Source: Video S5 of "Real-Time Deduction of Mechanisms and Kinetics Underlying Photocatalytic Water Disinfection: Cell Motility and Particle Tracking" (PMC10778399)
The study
The authors film E. coli in water with titanium dioxide (TiO2) nanowires, a photocatalyst activated by UV-A light, and use particle tracking and plating to study what the treatment does to the bacteria and how cells and nanowires interact.

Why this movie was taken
It is the "before" recording of the dark control, in which bacteria are with nanowires but receive no UV-A; a separate movie shows the end of the control (treatments lasted 60 min). Wild-type E. coli (AW405), washed and suspended in deionized water, were placed at room temperature in a culture dish whose surface was coated with nanowires. Phase microscopy, 10× phase objective, CCD camera; single greyscale panel, no fluorescent marker. Bacteria and nanowires look similar in phase contrast. Nanowires are described as micron-scale in length. Scale bar 10 µm. Frame interval is not stated and no clock is printed.

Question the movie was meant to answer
How do the bacteria behave around the nanowires at the start of the control without UV-A, and how do cells and nanowires interact?

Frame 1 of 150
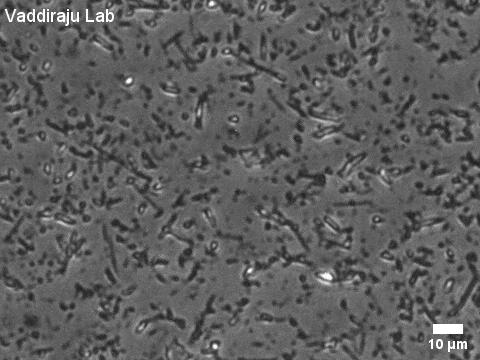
The system is wild-type E. coli resting on and swimming over a bed of TiO2 nanowires in deionized water. Each cell is a rod about 1 µm wide and a few µm long. Its flagellar motors are driven by protons flowing in across the membrane: counterclockwise rotation bundles the filaments for a run, and clockwise rotation of one or more motors triggers a tumble. With no nutrients added, that proton gradient has to come from internal reserves. UV-A would let TiO2 generate reactive oxygen species that damage the envelope. In the dark the wires should act mainly as obstacles and adhesive surfaces, although in another study thorn-like TiO2 nanowire films damaged E. coli membranes by puncture without light [PMC6757029]. The control therefore asks what contact alone does to motility.

At the start, the surface is crowded. Many short dark bodies of roughly 2 µm are compatible with single cells, some perhaps seen end-on, though wire fragments can look the same. Straight rods reaching nearly 20 µm are more likely nanowires or bundles. Short bodies cluster along several of them, which could be attached cells or aggregated wire pieces. A few bodies have comb-like edges, as expected if they moved during an interlaced exposure, so some cells may already be swimming. Only later frames can separate swimmers from stuck cells and wires.

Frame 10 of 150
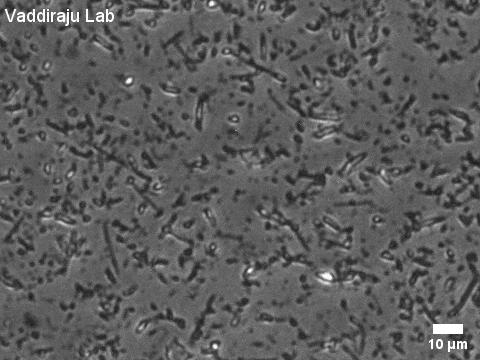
A minority of cells is already swimming over a bed that otherwise holds still. About seven small dark bodies each travel roughly 3–4 µm in these ten frames, on steady courses that point different ways. One leaves the small bodies to the left of the right-hand cluster and heads up past a ring-shaped neighbour; a second moves up toward that cluster, and others glide in the upper left and lower left. Different headings at the same moment rule out a common flow, and steady courses of this length are not what thermal jiggling gives, so flagella are probably propelling them. Each keeps to about 0.3–0.4 µm per frame; the frame interval is unknown, so this cannot be turned into a speed.

The long nanowires and most short bodies along and between them keep their positions, so any cells among those are stuck or not swimming. A few change tilt or outline on the spot, which a held cell with a turning motor or simple thermal rocking would both produce. The swimmers are fainter than the bed, probably because they pass slightly above it.

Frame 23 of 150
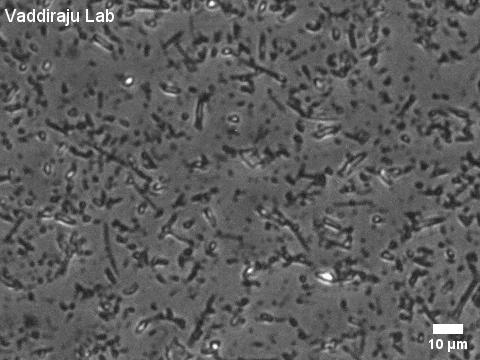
Several cells are now clearly making runs across the bed. At least seventeen small bodies move 3 µm or more in this interval. The fastest covers about 7 µm as it rises past the ring-shaped body toward the right-hand cluster. Another sets off from beside the upright rod left of centre and crosses the gap toward the bright-centred body, also covering about 7 µm. Neither slows on passing its neighbours, so proximity to wires or stationary bodies does not by itself capture a swimmer. Runs this straight need a proton gradient large enough to turn the flagella, so at least these cells remain energised in nutrient-free water.

Most of the several hundred dark bodies still keep their places, as do the long nanowires. The short body beside the central wires goes comb-edged, smooth and comb-edged again without leaving its site; a held cell with a turning motor would do this, but thermal jiggling or a recording artefact is not excluded. The stationary majority may be adhered cells, non-motile cells or wire fragments, and nothing here shows which surface holds them.

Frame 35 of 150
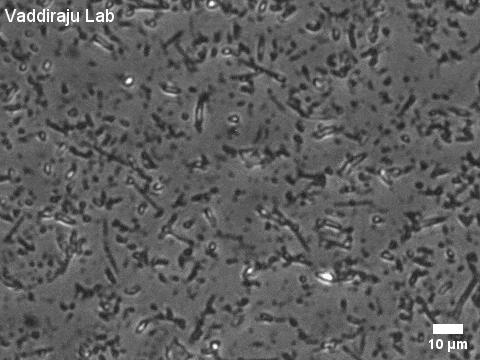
Cells keep running through the gaps while most of the bed stays attached. About nineteen small bodies move roughly 3–6 µm in this interval. One passes the edge of the right-hand cluster from below while another climbs beside it on a different heading, so the traffic is self-propelled and not carried by flow. The cell that left the upright rod now slips close by the bright-centred body and continues toward the central cluster without stopping. These are close passes between swimmers and stationary bodies, and none of the ones I follow ends in attachment here.

Just above the central cluster, a blurred patch sharpens into two short, parallel dark streaks. They are probably two neighbouring cells or wire fragments held loosely and tilting into the focal plane, and this change needs no motor.

The body just below the bright-centred one keeps its comb-like edge at the same spot throughout, so a fixed camera artefact is possible and comb edges alone should not be read as motor-driven wobbling. Actual displacement is the better sign of motility.

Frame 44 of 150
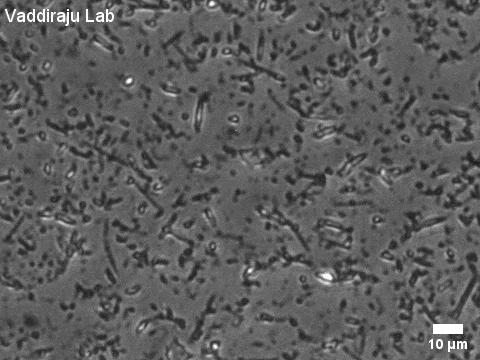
Swimming continues over the adhered bed, most visibly around the upper-right gap. One cell comes in from the right edge and passes just above a pair of small stationary bodies, a second moves away up and to the left, and a third climbs past the left side of the right-hand cluster. Each advances about 3–4 µm on its own heading. Another travels about 4 µm sideways near the lower right, and one moves up and left from the bottom. With paths crossing in several directions, flagellar propulsion explains them better than flow or thermal motion. Their close approaches to wires and neighbours do not stop them.

Above the central cluster, the paired streaks come apart: the left one stays at its site, while the right one shifts away by a micrometre or two and changes outline. It is probably a weakly held or slowly moving cell or fragment that has lost its neighbour, not simply a body rocking in place. Long nanowires and most short bodies beside them keep their positions, and without UV-A there is no photocatalytic damage to account for that stillness.

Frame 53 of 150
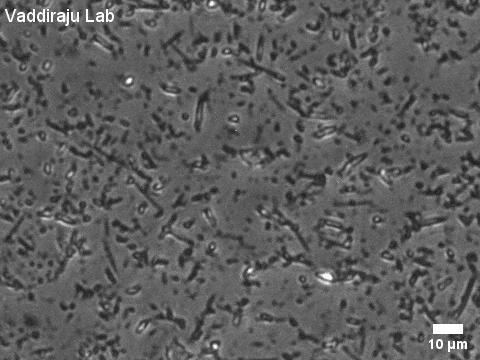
Swimmers keep crossing the surface without settling. At least eight small bodies move about 3–5 µm each: one runs to the left just above the stationary pair in the upper-right gap, another rises between that pair and the right-hand cluster, and a third moves up and left near the bottom past a pale-centred rod. The cell that crossed beneath the bright-centred body now reaches the remaining upright streak above the central cluster and carries on. In these encounters, contact or near contact is brief, so capture by wires must be less than certain even in the dark.

The body that parted from the streak now shows as a single dark spot farther to the right; it moves more slowly than the runners, and whether a motor drives it is uncertain.

In the lower gap beside a long slanted wire, a short rod with a pale tip becomes clearer next to a small dark body. A faint outline was already there when this interval began, so tilting into focus explains it better than a new attachment. The long wires and most of their neighbours hold position.

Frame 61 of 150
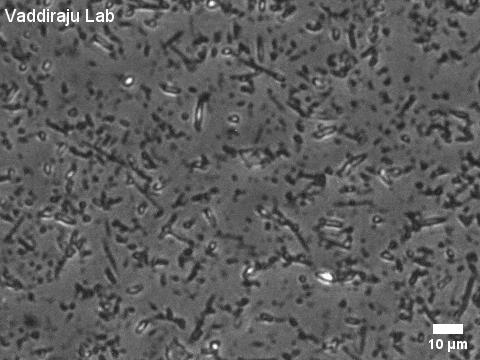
Cells go on running across the bed, and stationary bodies near them mostly stay attached. One crosses the upper-right gap above the right-hand cluster and covers about 4.5 µm; a second heads up and left away from it, and a third moves about as far up and left near the bottom. The courses are straight enough, and differ enough from each other, to point to flagellar propulsion. As one runner passes the pair of small dark bodies in the upper-right gap, the pair briefly looks thicker. The pair itself has held the same place since the recording began, so it is not a fresh settling, and the passing cell does not stay with it.

In the lower gap, the short pale-tipped rod beside the slanted wire fades to a faint outline but does not leave its site. If it is a cell, one end is probably attached and the other is tipping through focus. The rest of the bed is fixed, so the visible population consists of a small swimming fraction above a much larger stationary one.

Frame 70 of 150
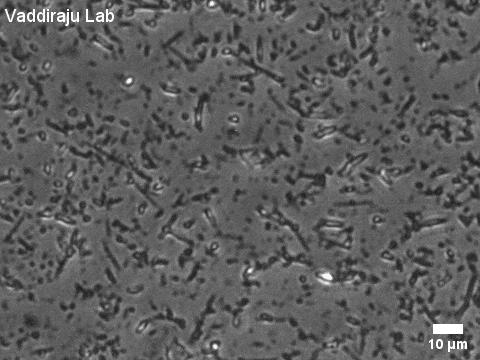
Runs continue in every part of the field while the attached majority stays put. About thirteen small bodies move 3–5 µm. In the upper-right gap one cell finishes its crossing toward the upper right, another keeps travelling left, and a third enters from the right edge, all passing near the stationary pair without joining it. Since they take different directions at the same time, they are swimming and not being carried. Their straight, unhurried passage by wires and clusters suggests that dark nanowires are obstacles cells can pass, at least when they swim slightly above them.

In the lower gap beside the long slanted wire, the pale-tipped rod is clear again at the place where it had faded. A body tethered at one end could tip away from the surface and swing back, and weak flagellar torque or thermal motion could both drive that. Above the central cluster, the body that had drifted off the upright streak now lies nearly level and is no longer advancing clearly, so it may be loosely held again.

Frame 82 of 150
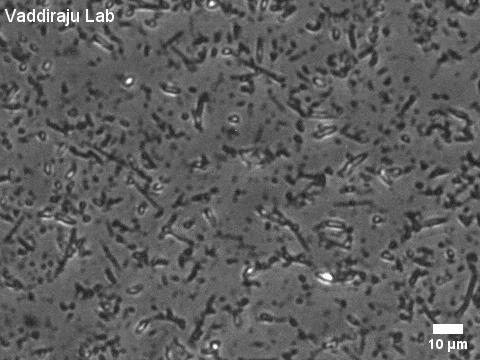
Self-propelled cells keep moving through the gaps: about nineteen small bodies travel 3–6 µm in this interval. The one that came in from the right edge has now passed well beyond the stationary upper-right pair and goes on to the left, while another moves down past the left flank of the right-hand cluster and a third continues up and left across a dense group of bodies at the lower left. Passing over or beside crowded bodies does not end these runs, so most such encounters leave no attachment.

Among the attached bodies, the rod along the upper side of the right-hand cluster lies nearly level for most of the interval, then its outer end dips toward its neighbours. That fits a cell or wire fragment held loosely, and a flagellar motor or thermal motion could push it. A small bright tip on the short chain below the pale central-right wire disappears early and is not seen again by the end; it may have tilted out of focus, and I see nothing travelling away from it. The stationary pair keeps its place.

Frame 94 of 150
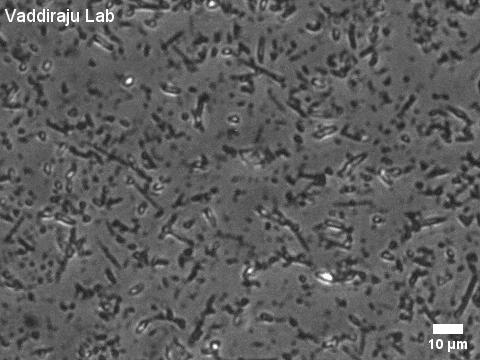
Cells still swim freely above the bed, with some of the steadiest runs so far. One travels left across the upper right for about 6 µm, another moves about as far up toward the upper edge, and the cell that passed beneath the bright-centred body now heads down to the right across the centre. Thirteen or so bodies move 3 µm or more. These long, nearly straight paths show that motors remain powered in nutrient-free water with nanowires close by.

The attached bodies change only locally. The bright tip on the short chain below the pale central-right wire becomes visible again early and stays, so it was more likely tilting while held at the chain than lost. Just above it, the thin pale line along the central-right wire weakens while its neighbours hold position, probably from slight tilting. The rod on the right-hand cluster steepens progressively without circling, and the upright rod left of centre opens into a narrow fork at its lower half. These slow changes need loose contacts and small forces; they give no evidence of a turning flagellar motor at those sites.

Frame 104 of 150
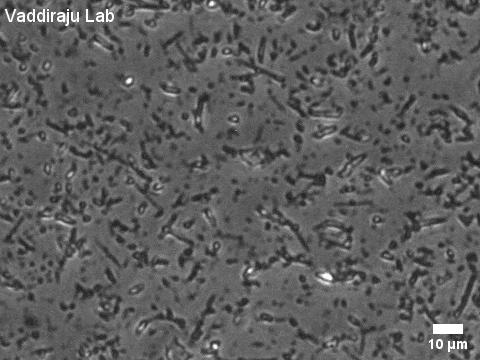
Swimming and loose attachment go on side by side. At least nine small bodies advance 3–5 µm: one continues left through the upper right, one keeps rising toward the upper edge, and one moves up and left through the crowded lower left. Their headings still differ, so no shared current carries them.

On the bed, one long body beside the upper central-right wire tips into clearer view while its near end stays at that wire. It is a faint, blurred outline at first, then sharpens about midway through the interval into a nearly level rod with a bright lower edge and stays that way. This fits a body hinged at one end and settling toward the surface. At roughly 11 µm it is long for a single starved E. coli, so a nanowire or bundle is more likely, though a filamentous cell or end-to-end pair is possible. Settling of this kind needs only gravity, thermal motion and surface attraction. The rod on the right-hand cluster keeps steepening. Swimmers that pass such bodies continue on their way, so attachment is not the usual result of an encounter here.

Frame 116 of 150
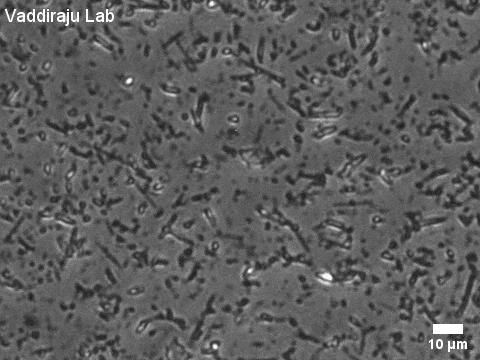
Cells keep swimming across the gaps while some contacts on the bed act as loose hinges. About sixteen small bodies move 3–6 µm. One comes down from the upper edge on the left, another reaches the upper edge on the right, and the cell that crossed the centre continues down toward the bright pair right of centre. A slower one climbs to the right across the lower middle. Several of these paths have been followed through many earlier frames with only gentle bends, as expected of long runs with few tumbles.

The long rod beside the upper central-right wire blurs and loses its outline early in this interval, then sharpens at the same place with a bright line along its lower edge. It is therefore rocking through focus while still held, and has not settled for good. Thermal motion is enough to explain this, and it gives no sign of steady motor-driven rotation. The short chain just below and to its right loses its pale outer tip early and becomes dark along its length, probably because that end tilted flat.

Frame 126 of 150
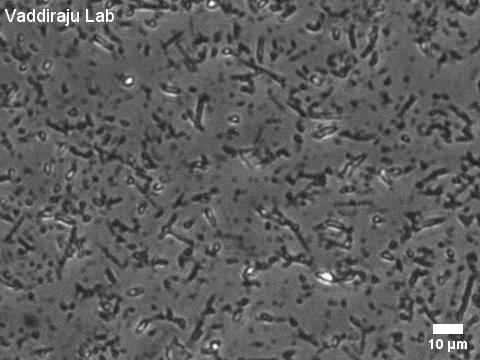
Runs over the bed continue, together with rocking at fixed contacts. About eleven small bodies move 3 µm or more. The leftward swimmer in the upper right covers another 5.5 µm and now passes just above the upper central-right wire. The cell crossing the centre arrives close to the bright pair right of centre, and another enters at the left edge, low in the field. The swimmer beside the upper central-right wire does not turn aside or stop, so a nearby wire need not trap or deflect a cell.

The long rod at that wire keeps its dark body and bright lower edge for roughly the first half of the interval, then fades to a thin pale line with its near end still at the wire. A loosely hinged nanowire or bundle moving through focus explains this best. In the gap above the central cluster, a short level body that was already present shifts slightly toward a small dark spot until the two look joined. It may be a loosely held cell making contact with a neighbour, but overlap in the image would look the same. The rod on the right-hand cluster looks thinner, probably from a slight tilt.

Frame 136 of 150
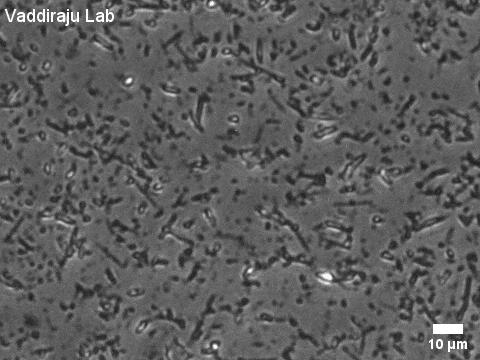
A swimmer changes course beside an obstacle in this interval. The cell rising from the right-hand cluster reaches the stationary pair in the upper-right gap and slows close to its near end, its earlier up-and-left course not continuing beyond it. A collision with the pair, a brief contact or a chance tumble nearby could each do this, and one event does not separate them. Elsewhere about twelve bodies move 3–4 µm, including the long leftward run above the upper central-right wire and new runs in the upper left and lower left, so motility is sustained.

Among attached bodies, the chain beside the bright pair right of centre lies as a smooth shallow curve for most of the interval, then bends into a zigzag near the end while staying at its site. The long dark line left of centre now also has a kink in its upper half. A single rigid nanowire should not kink this way, so both are probably several units joined end to end: adhered cells, wire fragments or both. Thermal motion or a weakly turning motor could bend such joints, and tilting through focus could exaggerate the kink. The short level body above the central cluster persists.

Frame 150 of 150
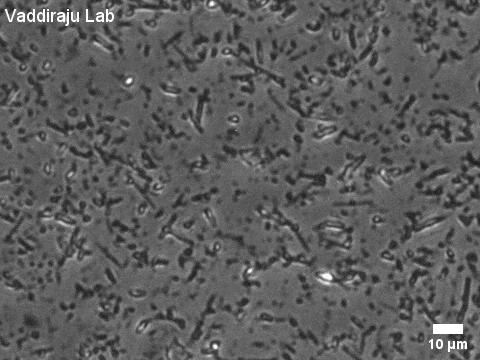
Cells are still swimming as the recording ends, above a bed where most bodies remain attached. About nineteen small bodies move 3–7 µm in this last interval. The leftward swimmer in the upper right adds another 5 µm to a track that has lasted nearly the whole movie, about 59 µm in all. The cell that slowed at the upper-right pair moves off up and to the right, so whatever contact it made was brief. Others run in the upper left and lower left.

The chain beside the bright pair right of centre kinks more sharply and its outer segment separates. The long wire near the right edge parts from the body at its upper end. These changes support loosely joined units. Above the central cluster, the joined level body bends into a hook and breaks into separate dots, so that contact did not hold its shape.

This baseline therefore shows a small but steadily motile fraction among many stationary bodies before any UV-A. It does not separate live adhered cells from non-motile ones or wire fragments, or show what holds them.

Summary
Wild-type E. coli swims by turning flagellar motors with protons flowing across its membrane; in deionized water that gradient must come from internal reserves. Here two populations share a surface with TiO2 nanowires without UV-A. Most of roughly 400 dark bodies stay at their sites from frame 1 to frame 150, as adhered cells, non-motile cells or wire fragments. Above them a small fraction swims throughout: in each interval about 7–19 small bodies move 3 µm or more, and about 45 tracks exceed 10 µm over the movie, the longest about 59 µm (frames 11–150). Their headings are spread in all directions and the long tracks are nearly straight, so neither flow nor thermal motion explains them. The swimmers are faint, probably because they pass slightly above the bed. Fixed bodies mainly tilt, rock or bend: the rod beside the upper central-right wire blurs and sharpens (frames 94–126), and a chain right of centre kinks and separates (frames 126–150). No clock is shown, so speeds can only be given per frame.

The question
Largely answered for behaviour. At the start of the dark control a minority of cells is actively motile, and the swimmers I followed pass close to wires and stationary bodies without sticking (frames 10–35, 61–82 and 116–126). One slowed beside a stationary pair and then left on a new heading (frames 126–150). I saw no well-supported new attachment; the pale-tipped rod in the lower gap (frames 44–70) was already faintly there and rocked through focus. Companion recordings help to interpret this, with identities taken from file order: the apparent end of the dark control has a similar number of long tracks, while the recording after UV-A has none. A lost swimming fraction, not stillness as such, is therefore the informative change. Stationary cells and wire fragments cannot be told apart, and a nanowire-free dish was not examined, so what holds the stationary bodies remains open.

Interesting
1. Swimmers differ in pace. Some run at 0.4–0.5 µm per frame on nearly straight paths, while others manage 0.15–0.25 µm per frame with more bends. If typical E. coli speeds of 10–30 µm/s apply, the movie probably lasts only a few seconds. Slow cells could have less proton gradient, fewer flagella or more drag near the surface. The spread is well supported, its cause is not; a membrane-potential dye and added glucose or lactate would help.

2. One swimmer bent its course at the upper-right pair (frames 126–150). A collision or a chance tumble could explain it. Confidence is low with one event; many encounters, scored against turning in open gaps and with a non-tumbling mutant (ΔcheY), would separate them.

3. Some attached rods pivot. The lower-left rod tilts progressively about its lower end (frames 1–150), and the upright rod left of centre opens from a narrow slit (frame 44) to a splayed V (frames 116 and 150), so contacts at one end could act as hinges. The motion is fairly certain; whether thermal forces, flow or attached cells drive it is not. Fluorescent cells and a cell-free wire control would test this.

